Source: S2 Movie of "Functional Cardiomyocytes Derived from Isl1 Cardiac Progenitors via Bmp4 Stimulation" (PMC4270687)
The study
The authors use a mouse embryonic stem cell line (AHF-GFP) in which a mef2c fragment, active in the Isl1 domain of the anterior heart field, drives GFP. They form embryoid bodies, sort GFP-positive progenitors at day 5.5, plate them on fibronectin, add Bmp4 or vehicle, and study how the cells differentiate over about 6 days.

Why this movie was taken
It shows a live culture grown from sorted progenitors treated with Bmp4 (25 ng/ml in the methods, added 6 hours after plating). S1 Movie is the vehicle control. The view is a single panel that looks like transmitted light; no fluorescent marker is described for it, so colour tints should not be read as a reporter. The exact day of filming is not given for the movie (the text says within 6 days of culture). Frame interval, playback speed, magnification and scale are not stated, and the frames seen have no clock, label or scale bar.

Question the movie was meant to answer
What spontaneous activity, if any, does the Bmp4-treated culture show, where in the field, and with what pattern over time?

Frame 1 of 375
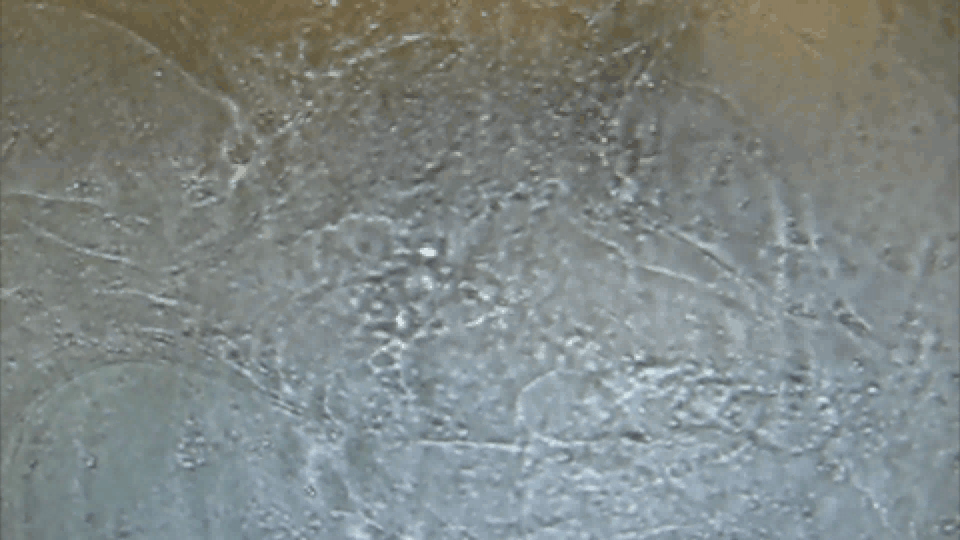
The culture descends from anterior heart field progenitors, sorted because the mef2c fragment was active in them and then plated on fibronectin with Bmp4. In the embryo, Isl1 progenitors can become cardiomyocytes, smooth muscle or endothelium, and Bmp signalling, acting through Smad1/5/8, helps move them from proliferation into differentiation. A cell that takes the cardiomyocyte route builds sarcomeres and calcium-handling machinery. Immature cardiomyocytes often fire on their own, and gap junctions spread each action potential so that neighbours shorten together. Smooth muscle cells can also contract, but usually more slowly and for longer. The movie therefore asks whether these cells have become functionally excitable, and whether any activity is local or shared.

At this moment the cells form a spread, uneven layer rather than scattered single progenitors. Long, thin cells or processes run between neighbours, broad smooth areas with curved borders probably mark very flat cells or sheet edges, and granular, refractile patches near the centre and toward the lower right suggest piled-up cells, with some debris possible. Contrast here comes from cell edges and thickness, so shape alone cannot assign a lineage. A single frame also cannot show contraction, so whether the layer is active remains open; rhythmic, repeated shortening in later frames would be the evidence for it.

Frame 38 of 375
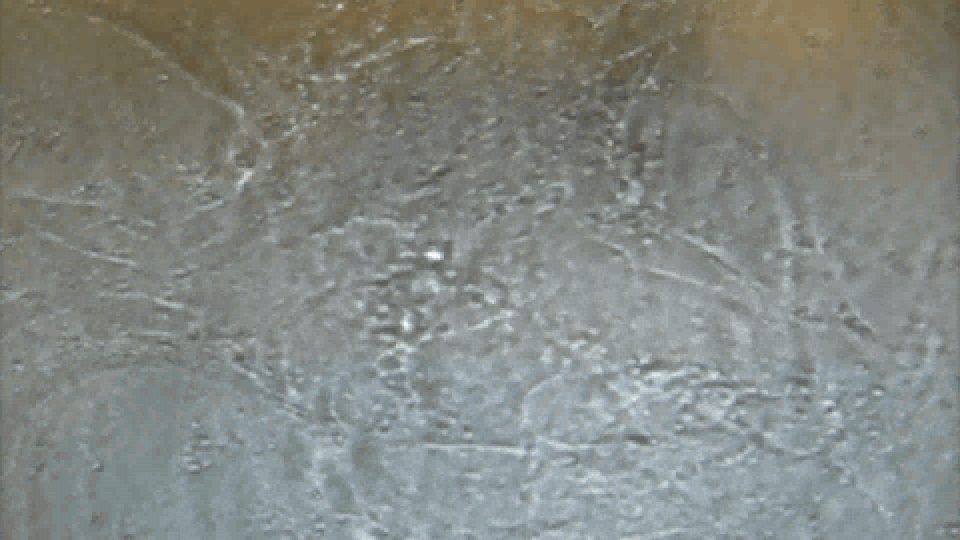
The culture gives no clear sign of local contraction over this interval. The refractile cluster at the centre, the long processes beside it and the granular patch toward the lower right all shift slightly, partly return, and shift again, in nearly the same direction and by similar amounts. A contracting group of cardiomyocytes would normally draw its surroundings inward, moving attached cells toward a focus and stretching those farther out. Here the spacing between cells hardly changes and the processes neither shorten nor buckle, so whole-field movement of the camera or dish is the simplest explanation. A weak, shared pull through the sheet remains possible, but these frames cannot establish it. The fading of the curved border at lower left comes with a general loss of contrast, so it is not evidence that the sheet retracted.

The layer stays attached and intact. This short window cannot rule out excitability, because immature cardiomyocytes may pause between beats or shorten only briefly.

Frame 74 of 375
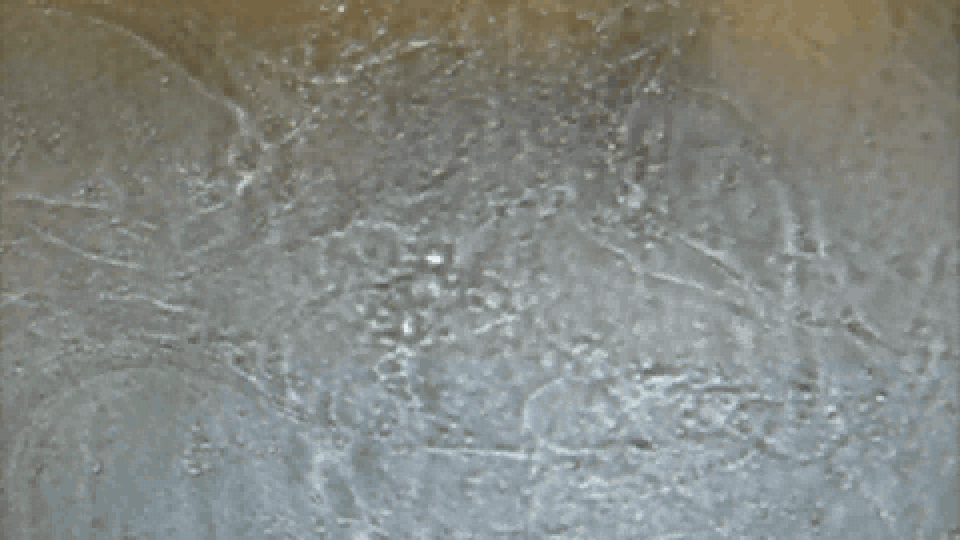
Part of the layer contracts once and then relaxes, so at least some of these progenitor descendants have become contractile. Shortening begins near frame 45 and peaks around frames 49–51. The cells above and to the right of the central refractile cluster move down toward it while the strands at the far left move in from the opposite side, and the cluster itself edges toward the straight process below, which stays nearly fixed. The largest displacement is under 1% of the field's width, but opposed movements meeting at one place cannot come from a slipping dish, although the whole view does drift sideways just before. About half of the deformation is undone by frames 57–58 and nearly all by frame 65; the layer is then steady.

The likely cause is a calcium rise driving actomyosin shortening, with elastic attachments restoring the cells as calcium falls; calcium is not measured. The shortening takes fewer frames than the recoil. Passive cells can be dragged along, so moving does not make each one a cardiomyocyte. The slight downward shift by frame 74 is shared by cluster and process, so it is not a second contraction, and one event cannot show rhythm.

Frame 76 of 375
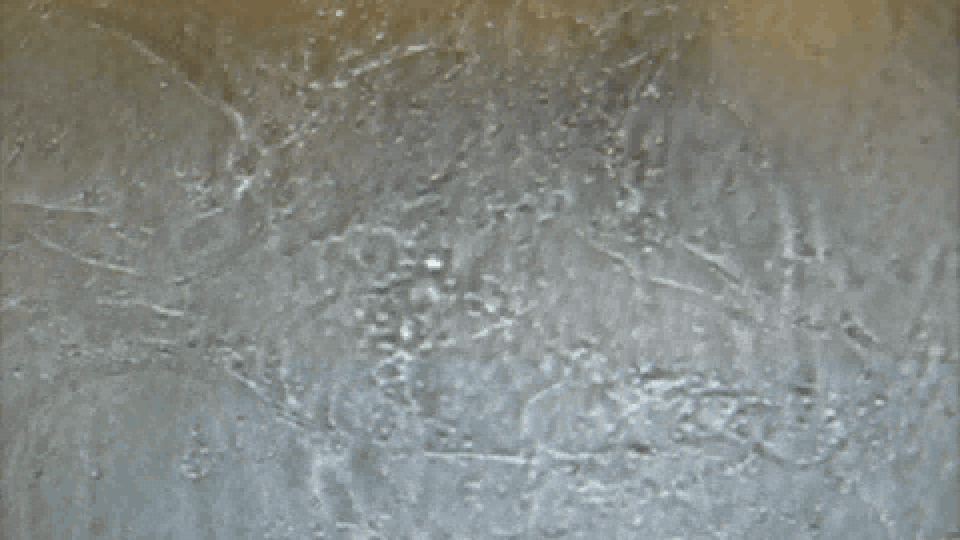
The layer does not contract over these two frames. The refractile cluster, the straight process below it and the curved border beside it all shift the same way by nearly the same amount, and the tissue that converged on the cluster around frame 50 keeps its spacing. A contraction would have brought the left strands and the cells above the cluster toward each other again, so movement of the dish or camera is the simplest cause.

The cells therefore remain at rest after their first beat. The sharper curved edge at lower right does not show cells pulling taut, because fine detail changes across the whole image just after a refresh of the compressed video.

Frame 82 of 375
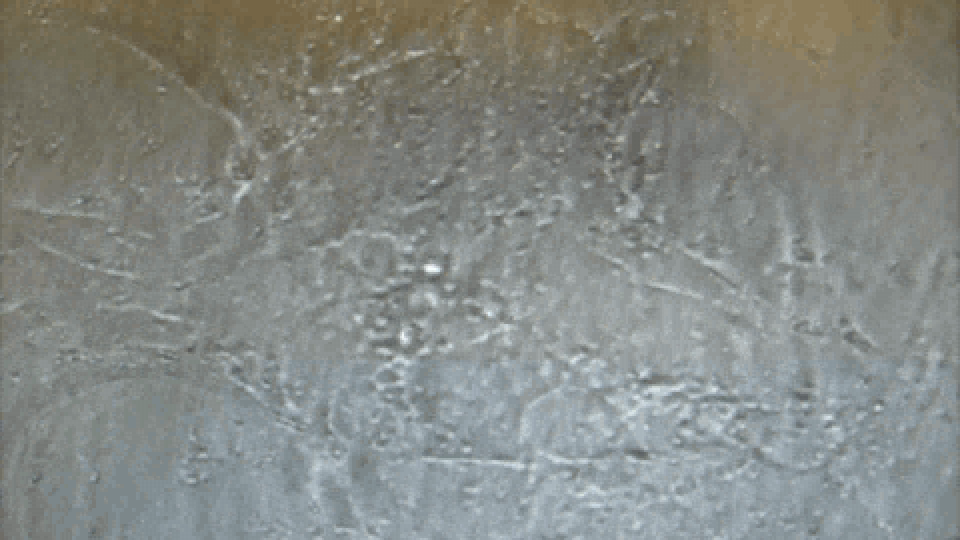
The layer stays relaxed. The refractile cluster, the straight process below it, the curved border beside it and the long strands on both sides all drift the same way, so this is movement of the dish or camera rather than of the cells. The drift is large, about 1% of the field's width since frame 72 and greater than any displacement in the beat near frame 50, yet strands and cell borders keep their shapes and spacing, with no buckling or tearing. Movement that carries everything equally says nothing about cell tension.

The cluster may gain slightly on the process, but the difference is too small to show a sustained pull. The contractile cells are therefore probably between beats, with one beat seen so far and no repeat from which to judge rhythm.

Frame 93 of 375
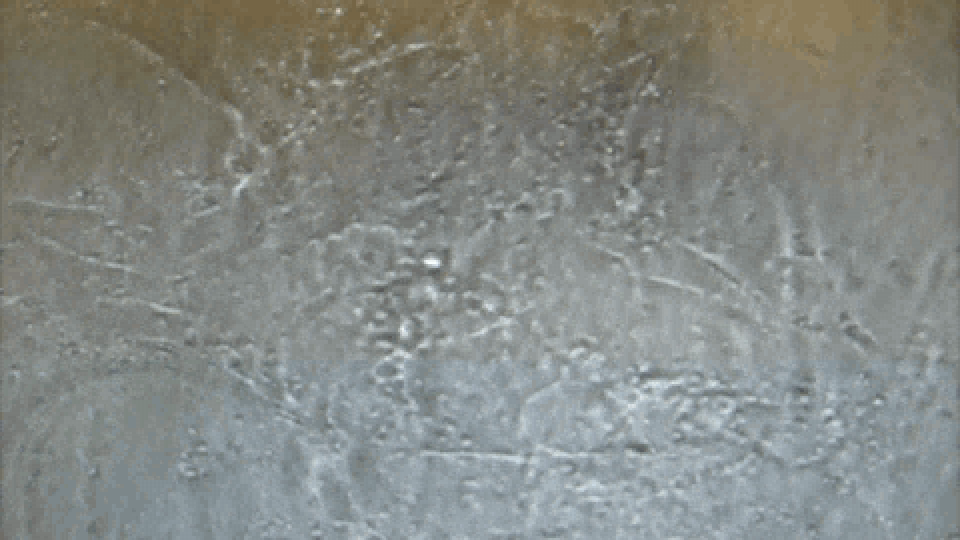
The layer again shows no local beat. It stays almost still until about frame 87 and then moves gradually back, reversing the drift of frames 76–82. The straight process below the central cluster and the curved border beside it make the same return by almost the same amount, so the gap between cluster and process barely changes. Relaxing cells would instead have sprung back while anchored neighbours lagged, so nothing here suggests that contractile tension was being held and released.

Slow movement of the dish or camera explains the shift. The strands and cell borders keep their shapes, with no focus of shortening. The cells that contracted near frame 50 have therefore now been quiet for about 30 frames, much longer than that contraction lasted, which fits excitable tissue resting between infrequent activations. A single beat still cannot establish a rhythm.

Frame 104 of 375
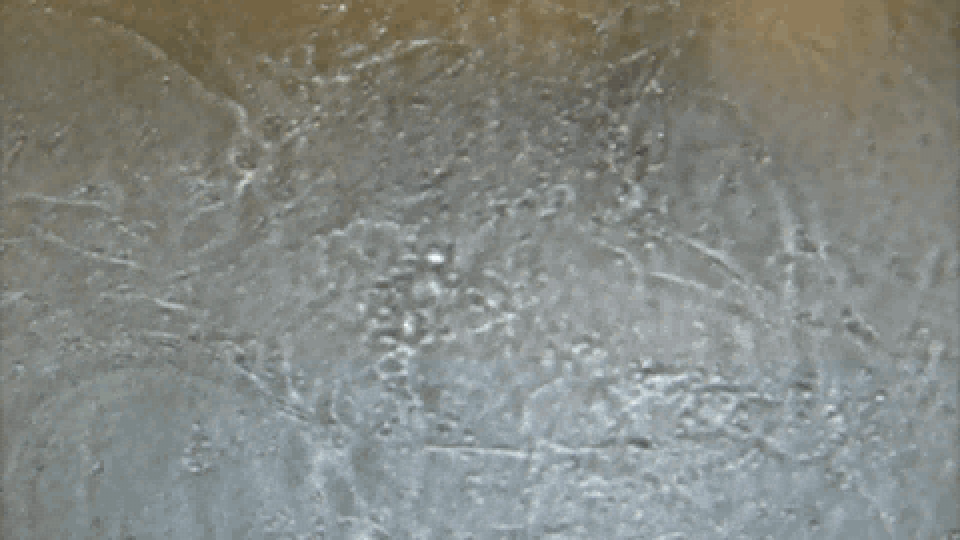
The layer shows no separable contraction over this interval, so the beat near frame 50 still has no repeat. The central refractile cluster and the straight process below it creep in the same direction, with a slightly larger step at the end, and the gap between them stays essentially constant. The junction of strands at upper left and the small granular patch at lower left shift much the same way. A contraction should instead draw the far-left strands and the cells above the cluster toward it, as near frame 50, and that pattern does not appear here.

Slow movement of the dish or camera therefore remains the most likely cause. The layer stays attached, with no buckled or shortened strands. The curved border near the process fades only as fine detail is lost to compression, so this does not show cells retracting. Rest since about frame 65 means any repeating activity has a long pause relative to its shortening, as expected if the cells await a slow pacemaker depolarisation; these frames cannot show whether one is under way.

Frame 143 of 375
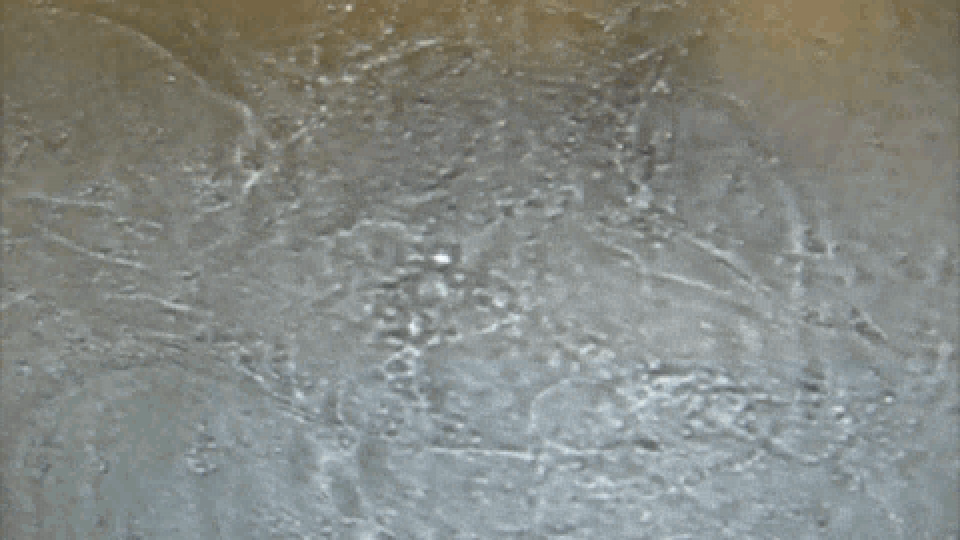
The layer contracts again, repeating the beat that began near frame 45. Shortening starts around frame 106 and is maximal at frames 110–112. As before, the cells above and to the right of the central cluster move toward it, the far-left strands and the junction at upper left move in from the other side, and the strands right of the cluster shift slightly leftward while the lower one becomes a longer, continuous line. The straight process below hardly moves. The arrangement is half restored by frame 117, almost fully by about frame 123, and then steady.

The same tissue moves in the same directions both times, so the beats probably come from one established contractile patch rather than from chance twitches. Shortening again takes fewer frames than recoil, as expected if calcium-activated force develops faster than it is cleared. The shift by frame 143 carries cluster, junction and lower-left granules together, so it is drift. Two beats about 61 frames apart suggest repeated self-activation but do not establish a rhythm, and the cell type is not identified.

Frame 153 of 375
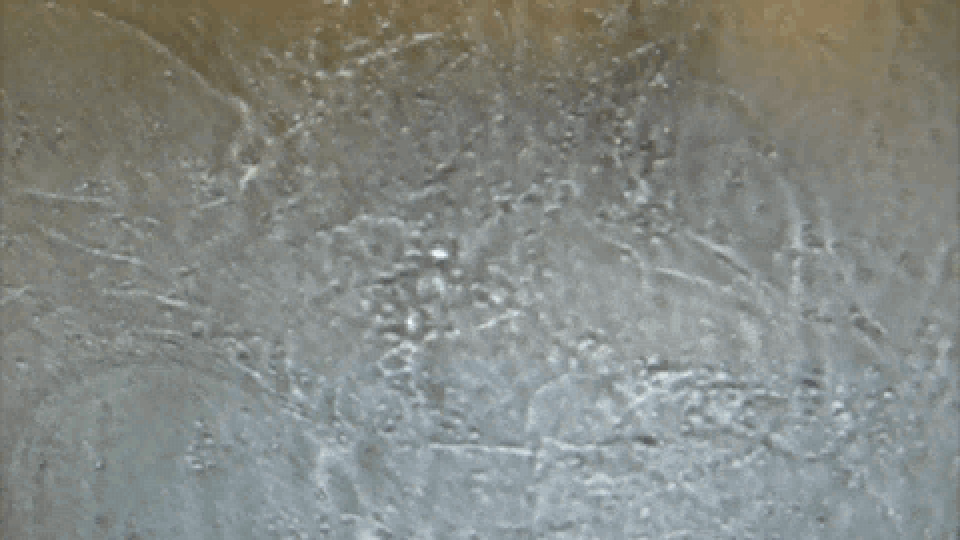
The layer does not contract here and is at rest after the beat of frames 106–123. The cells creep together and take a further small step by about frame 153. The central refractile cluster, the straight process below it and the strands to its right take that step in the same direction and by similar amounts. The gap between cluster and process therefore stays essentially unchanged, and no strand visibly shortens or buckles. The far-left strands and the cells above the cluster do not approach each other as they did in both beats, so slight movement of the dish or camera is the simplest reading.

This quiet stretch is about as long as the pause after the first beat, which fits infrequent firing with the cells resting between activations. If the spacing of about 61 frames holds, the next shortening should begin near frame 167.

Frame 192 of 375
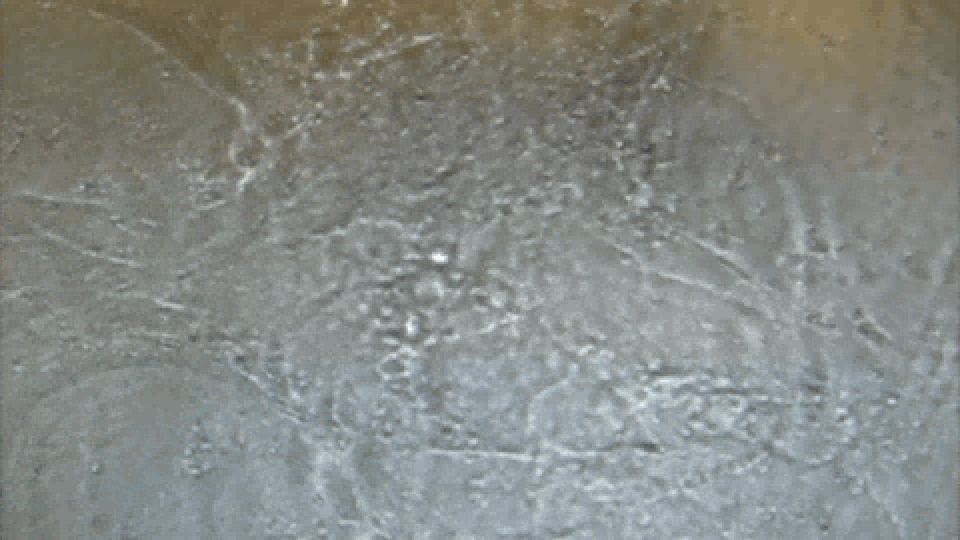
The layer contracts a third time, beginning around frames 168–169 and peaking at frames 173–175. The whole field first slips sideways together up to frame 168, which is dish or camera movement. The response that follows is uneven and familiar: the cells above and to the right of the central cluster crowd down toward it, the far-left strands move in from the opposite side, the lower strand on the right draws into a longer line, and the gap to the straight process below narrows slightly. The left strands have recoiled by about frame 180, while the tissue above the cluster returns more slowly, until about frame 190. Unequal recoil probably reflects different stiffness or attachment of neighbouring cells.

The three beats begin near frames 45, 106 and 169, so slow, regular self-activation is now likely. The video refreshes its detail every 24 frames, which makes this onset look abrupt because frame 169 is a refresh, but that period does not match a spacing of 61–63 frames and cannot produce the repeating inward movement. A further shortening near frame 231 would support a rhythm.

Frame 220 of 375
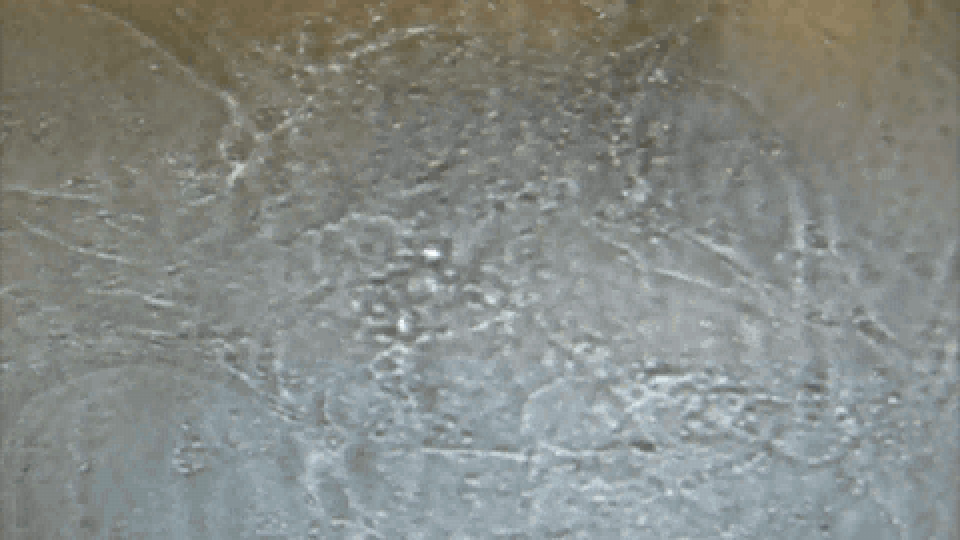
The layer does not contract over this interval. It finishes settling after the beat of frames 168–190 and then keeps its internal arrangement. The gap between the central cluster and the straight process reopens a little, and between frames 215 and 220 the strand junction at upper left, the long strands at the left and the cluster shift leftward while the far right hardly moves. This is not tension fading through attached cells. Spacing grows steadily in both directions across the view, by more than 1% from frame 192 to 220, as when the camera's magnification or distance changes, and this enlargement adds to a sideways slip.

A contraction would have brought the left strands and the tissue above the cluster toward each other, whereas here they move slightly apart. The cells therefore appear to be resting between beats, with the next expected near frame 231 if the earlier spacing holds.

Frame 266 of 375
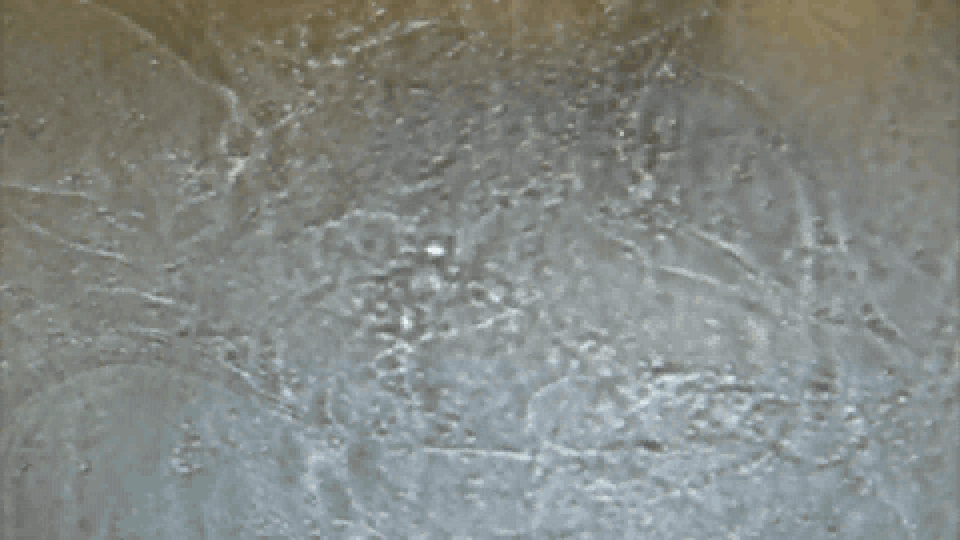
The layer contracts a fourth time, close to the time expected from the earlier spacing, so slow, regular self-activation is well supported. Shortening begins around frame 233 and peaks at frames 239–240. The far-left strands and the junction at upper left move toward the centre, the cells above and to the right of the central cluster move toward it from the other side, the lower strand on the right becomes a longer, continuous line, and the rounded outline just below the cluster is lost. About half of this is undone by frame 246 and almost all by frame 258, with the left strands returning first, as expected of contractile cells deforming attached neighbours that then recoil elastically.

Onsets near frames 45, 106, 169 and 233 are 61–64 frames apart. The video refreshes every 24 frames, so these onsets fall at different points in its cycle and compression cannot set the rhythm. Which cells pace the tissue, and whether they are cardiomyocytes, is not shown.

By frame 266 the cluster and junction edge away from the straight process, but the view as a whole has enlarged and shifted, so this is not a new pull.

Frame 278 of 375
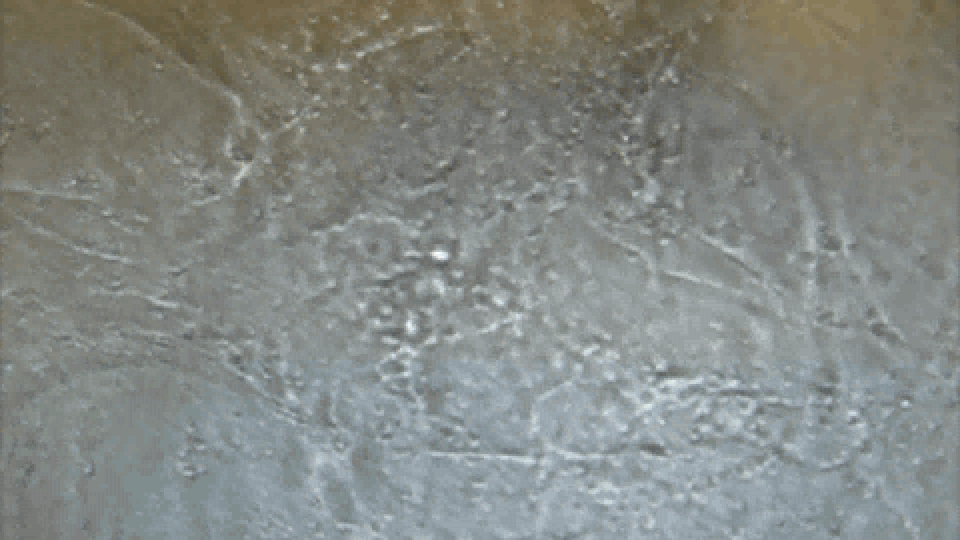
The layer shows no separable contraction here and is in a quiet stretch after the fourth beat, which began near frame 233. The central cluster drifts slowly, with a slightly larger step at frame 278. The straight process below it, the curved border beside that process, the strand junction at upper left and the strands on the right drift in the same direction by similar amounts, so the gap between cluster and process stays nearly constant. Movement of the dish or camera explains this, since the left strands and the tissue above the cluster do not converge.

The rounded outlines below the cluster and in the lower right patch look crisper at frame 278, but fine detail changes across the whole image, so cell rounding cannot be inferred. If the tissue keeps pacing itself slowly, the next local shortening should come near frame 296.

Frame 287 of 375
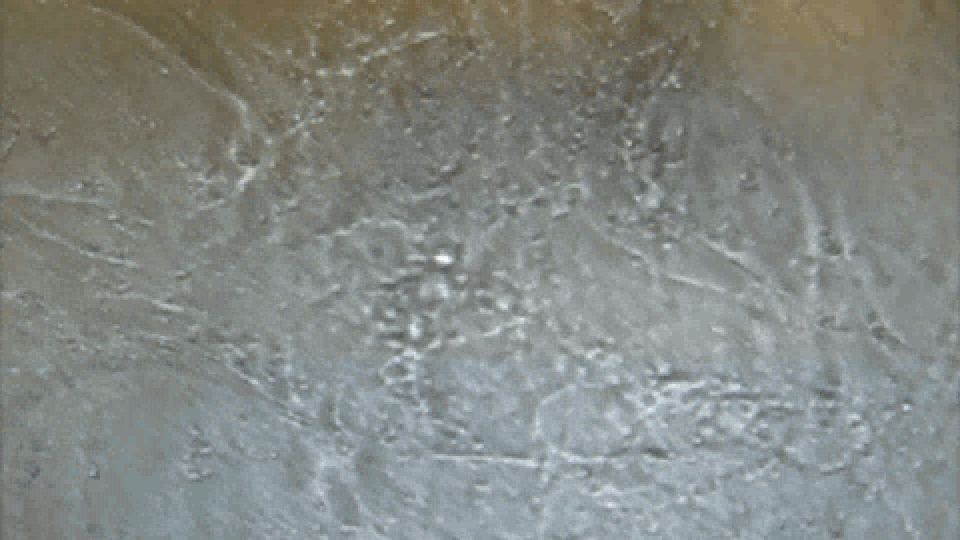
The layer again shows no separable contraction, so its quiet stretch after the probable fourth event near frame 235 continues. The central cluster creeps slowly sideways and toward the straight process below it, with a small extra step at frame 287. The process, the ring-like outline under the cluster, the strand junction at upper left and the granular patch at lower left move the same way by similar amounts. The gap between cluster and process is therefore essentially unchanged, and the strands neither shorten nor buckle, which favours slow dish or camera drift over cells pulling on their neighbours.

The sharper outlines at frame 287 appear across the whole field and do not show that cells have rounded or tightened. Quiet here is compatible with slow pacing, since the next event was expected only near frame 296, but it does not show that the cells are recovering between beats.

